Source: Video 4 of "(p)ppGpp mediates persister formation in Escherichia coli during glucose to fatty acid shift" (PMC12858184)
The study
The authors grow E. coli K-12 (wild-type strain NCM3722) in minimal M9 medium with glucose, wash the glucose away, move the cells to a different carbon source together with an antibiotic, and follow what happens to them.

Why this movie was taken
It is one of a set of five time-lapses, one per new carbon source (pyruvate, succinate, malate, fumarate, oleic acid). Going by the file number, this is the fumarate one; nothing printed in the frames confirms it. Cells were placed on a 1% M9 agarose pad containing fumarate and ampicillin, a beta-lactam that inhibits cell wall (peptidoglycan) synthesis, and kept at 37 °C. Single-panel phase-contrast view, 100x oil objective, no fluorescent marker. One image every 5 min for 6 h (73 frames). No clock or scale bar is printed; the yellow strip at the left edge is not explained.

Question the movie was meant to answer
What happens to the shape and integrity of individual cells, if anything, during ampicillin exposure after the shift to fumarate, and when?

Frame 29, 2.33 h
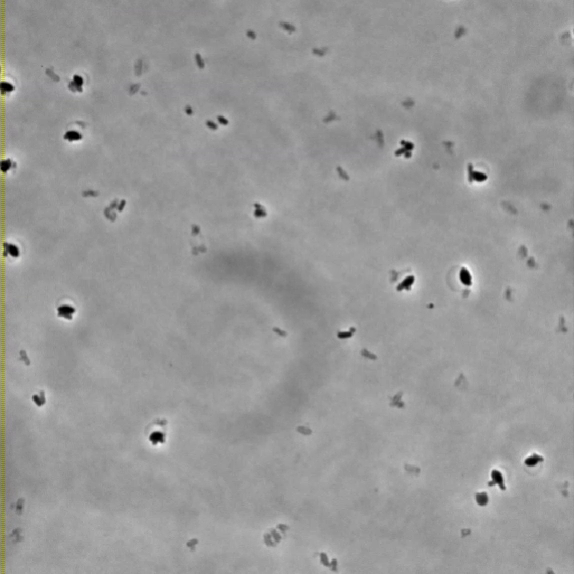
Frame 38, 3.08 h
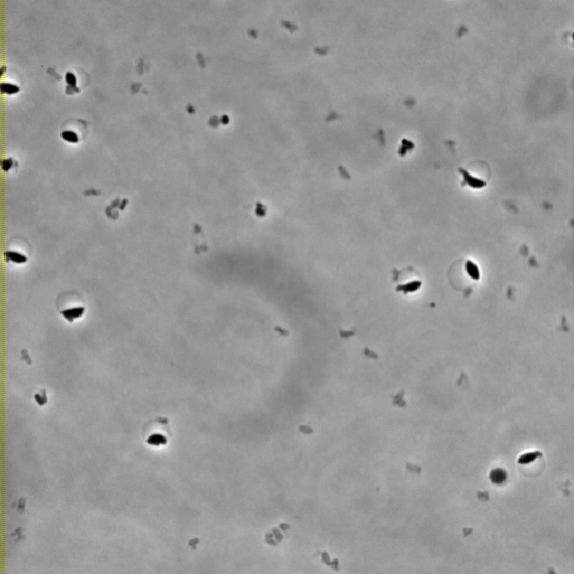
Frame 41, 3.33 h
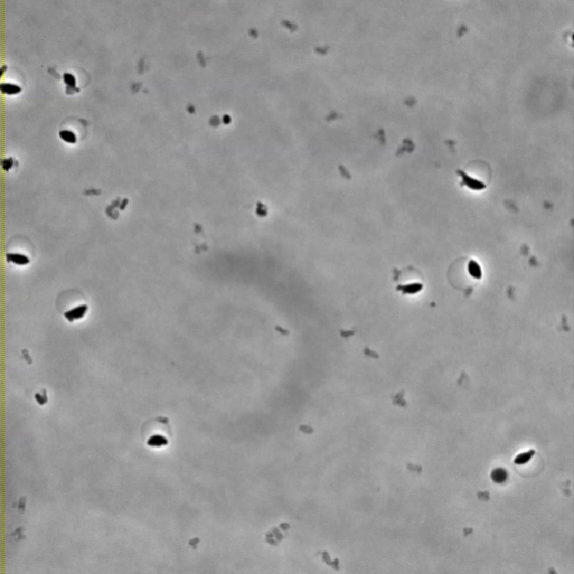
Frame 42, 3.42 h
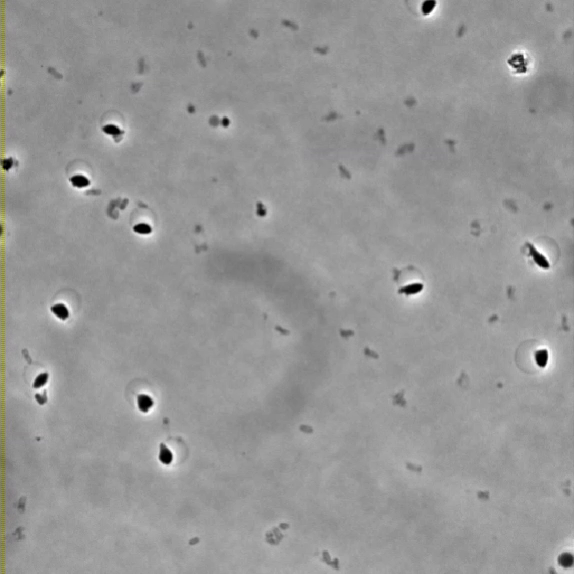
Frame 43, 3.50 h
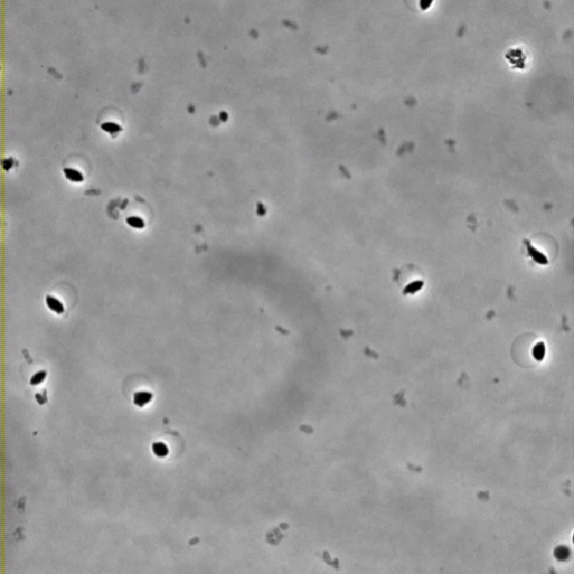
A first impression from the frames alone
The outer envelope of wall-deficient cells grows several-fold while the cytoplasm hardly enlarges. Seen: from about 2.0 h thin-edged pale compartments grow beside dense cytoplasm. By 4.25-5.0 h, judged by eye, many are clearly wider than a starting rod was long and several times its width, while the dark lens stays about the size of one original cell. Established: a lipid bilayer stretches by only a few percent before it ruptures. Inference: even a flattened disc of this diameter needs several times a rod's envelope area, so stretching or unfolding alone is unlikely to account for it. The cells probably kept adding outer membrane (phospholipid, LPS) for 2-3 h after wall failure, uncoupled from cytoplasmic growth. Trapped periplasmic solutes, perhaps including wall fragments from futile synthesis, could draw in the water. This would be stronger evidence of continued metabolism than the lens shapes used in the notes.

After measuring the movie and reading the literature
Ampicillin-bulged E. coli grow oversized outer envelopes
In one movie, all eight ampicillin-bulged E. coli bodies that could be measured inflated a thin clear envelope to at least about two to four times a rod's surface while the dense cell body barely grew in the later stage; continued membrane production is the likely but untested cause.

What cannot be tested comes first. No inhibitor, energy poison, no-carbon control, membrane label or depth image exists here, so the cause of the growth is inferred.

When ampicillin blocks wall synthesis, an E. coli rod usually bulges and bursts. Here most of about 67 starting cells end as ghosts, while about ten bodies in view at 3.3 h follow another course. In the two traced from the start, one rod bulges, its dense cytoplasm moves into the bulge, and a thin-rimmed clear compartment appears beside it and grows for hours.

The rim is real: fitted circles score 6-8 grey levels in all eight measured bodies, against at most 2.7 in empty field. A slide of loose bodies at frames 41-42 does not create the growth, since radii continue and ghosts hold still.

The first reader's geometric argument holds. A flat disc is the smallest envelope that gives such an outline. Against a generously drawn long rod it needs 2.1-4.1 times the surface: over twofold in 8 of 8, at least threefold in 6 of 8. The two smallest bodies would be inconclusive if their parents had been joined pairs. Stretching cannot supply this by established membrane mechanics, so new membrane is the best inference.

The claim about cytoplasm needs dating. From 2.33 to 5.0 h the dense body grows 1.35-1.6-fold in five bodies, which speaks against 'hardly enlarges'. From 3.67 to 5.0 h the contrast is sharp in 8 of 8: disc area rises 1.5- to 2.8-fold, dense area 3-15%. Both then stop, and the dense area shrinks slightly or holds. On pyruvate, 2 of 2 measured bodies show the contrast: dense area rises 9-17%. No compartments were seen on succinate, malate or oleic acid. One movie each cannot establish a carbon effect.

The source paper describes only lysis at 1-4 h. Its Fig. 1D shows this field but stops at 2.5 h, with the rounded bodies unmarked; Figs 2-4 and the supplement do not show them.

The phenomenon is known. In spheroplasts of a close relative, outer membrane is made faster than plasma membrane and leaves a large periplasm. Wall-deficient E. coli under beta-lactams, in osmotically supported medium, show a vast periplasm with areas measured over time. Spheroplasts without osmotic support are known in tolerant Enterobacterales. What is left is a modest new case: K-12 on minimal medium with no osmoprotectant stated, plus a geometric minimum for the envelope gain. Viability was not tested, and calling the compartment periplasm rests on resemblance.

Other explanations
1. Passive swelling of the existing envelope. For: pale dilute contents, round shape. Against: flat-disc minimum exceeds a generous rod by 2.1-4.1x in 8 of 8; growth over hours. The deciding inhibitor test is missing. About 0.10.
2. Inner-membrane vacuole or resealed lysed compartment rather than periplasm. For: E. coli protoplasts and L. amnigena spheroplasts form plasma-membrane vacuoles; no label here. Against: the rim carries no dark cytoplasm and the lens sits at one edge of the pale disc. Would still need new or transferred membrane. About 0.14.
3. Membrane from neighbours or debris. For: C and E touch ghosts. Against: D is isolated through about 3.1 h and already swelling. Only one clean case. About 0.03.
4. Flattening by a thinning pad. Against: the flat disc is already the minimum; lenses become rounder, not wider. About 0.02.
5. Halo or defocus. Against: empty-field and dark-body controls. Below 0.01.

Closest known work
Nearest: PMC7264237 (opened). In enlarged spheroplasts of Lelliottia amnigena (same family as E. coli) 'the rate of expansion and synthesis of the outer membrane is higher than that of the plasma membrane, and consequently a large periplasmic space is formed'; D. grandis outer membrane likewise expands much faster. Same phenomenon and explanation; differs in species, medium, time scale.
PMC7991099 (opened): beta-lactam-treated wall-deficient E. coli become large spheres with a vast periplasmic space under a 1.1 um ceiling; cytoplasmic and whole-cell areas measured over time; larger periplasm at low Mg2+. Same species and geometry; differs in rich, osmotically supported L-form medium.
PMC8853513 (opened): meropenem-tolerant Enterobacterales form enlarged spheroplasts that do not absolutely need osmotic support; many E. coli lyse.
PMC8372035 (opened): minutes-long bulging and swelling of E. coli, modelled with fixed membrane area.
PMC6463199 (opened): E. coli giant protoplasts.
PMC6642908 (not opened, abstract only): D. grandis spheroplast enlargement.
LEFT AS NEW: only the setting (K-12 on M9 pads, no osmoprotectant stated, fumarate and pyruvate) and a geometric minimum for envelope gain.

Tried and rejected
Halo or noise origin of the rim: rejected by controls. Splice at frames 41-42: ghosts stay put, only loose bodies slide, radii of B and D are continuous. Fusion: not seen in the 2 traced bodies. 'Cytoplasm hardly enlarges' from 2 h: rejected; after 3.67 h: holds in 8 of 8. Single-threshold dependence of the lens: checked at four thresholds, x1.01-1.20. Early fits, J_pre, K_pre and late I_post discarded. Carbon-source effect: not claimed, one movie each. Not done: blinded tracing, exact fraction of starting cells, individual parents for 6 of 8 bodies. Search on uncoupled surface synthesis found nothing closer.

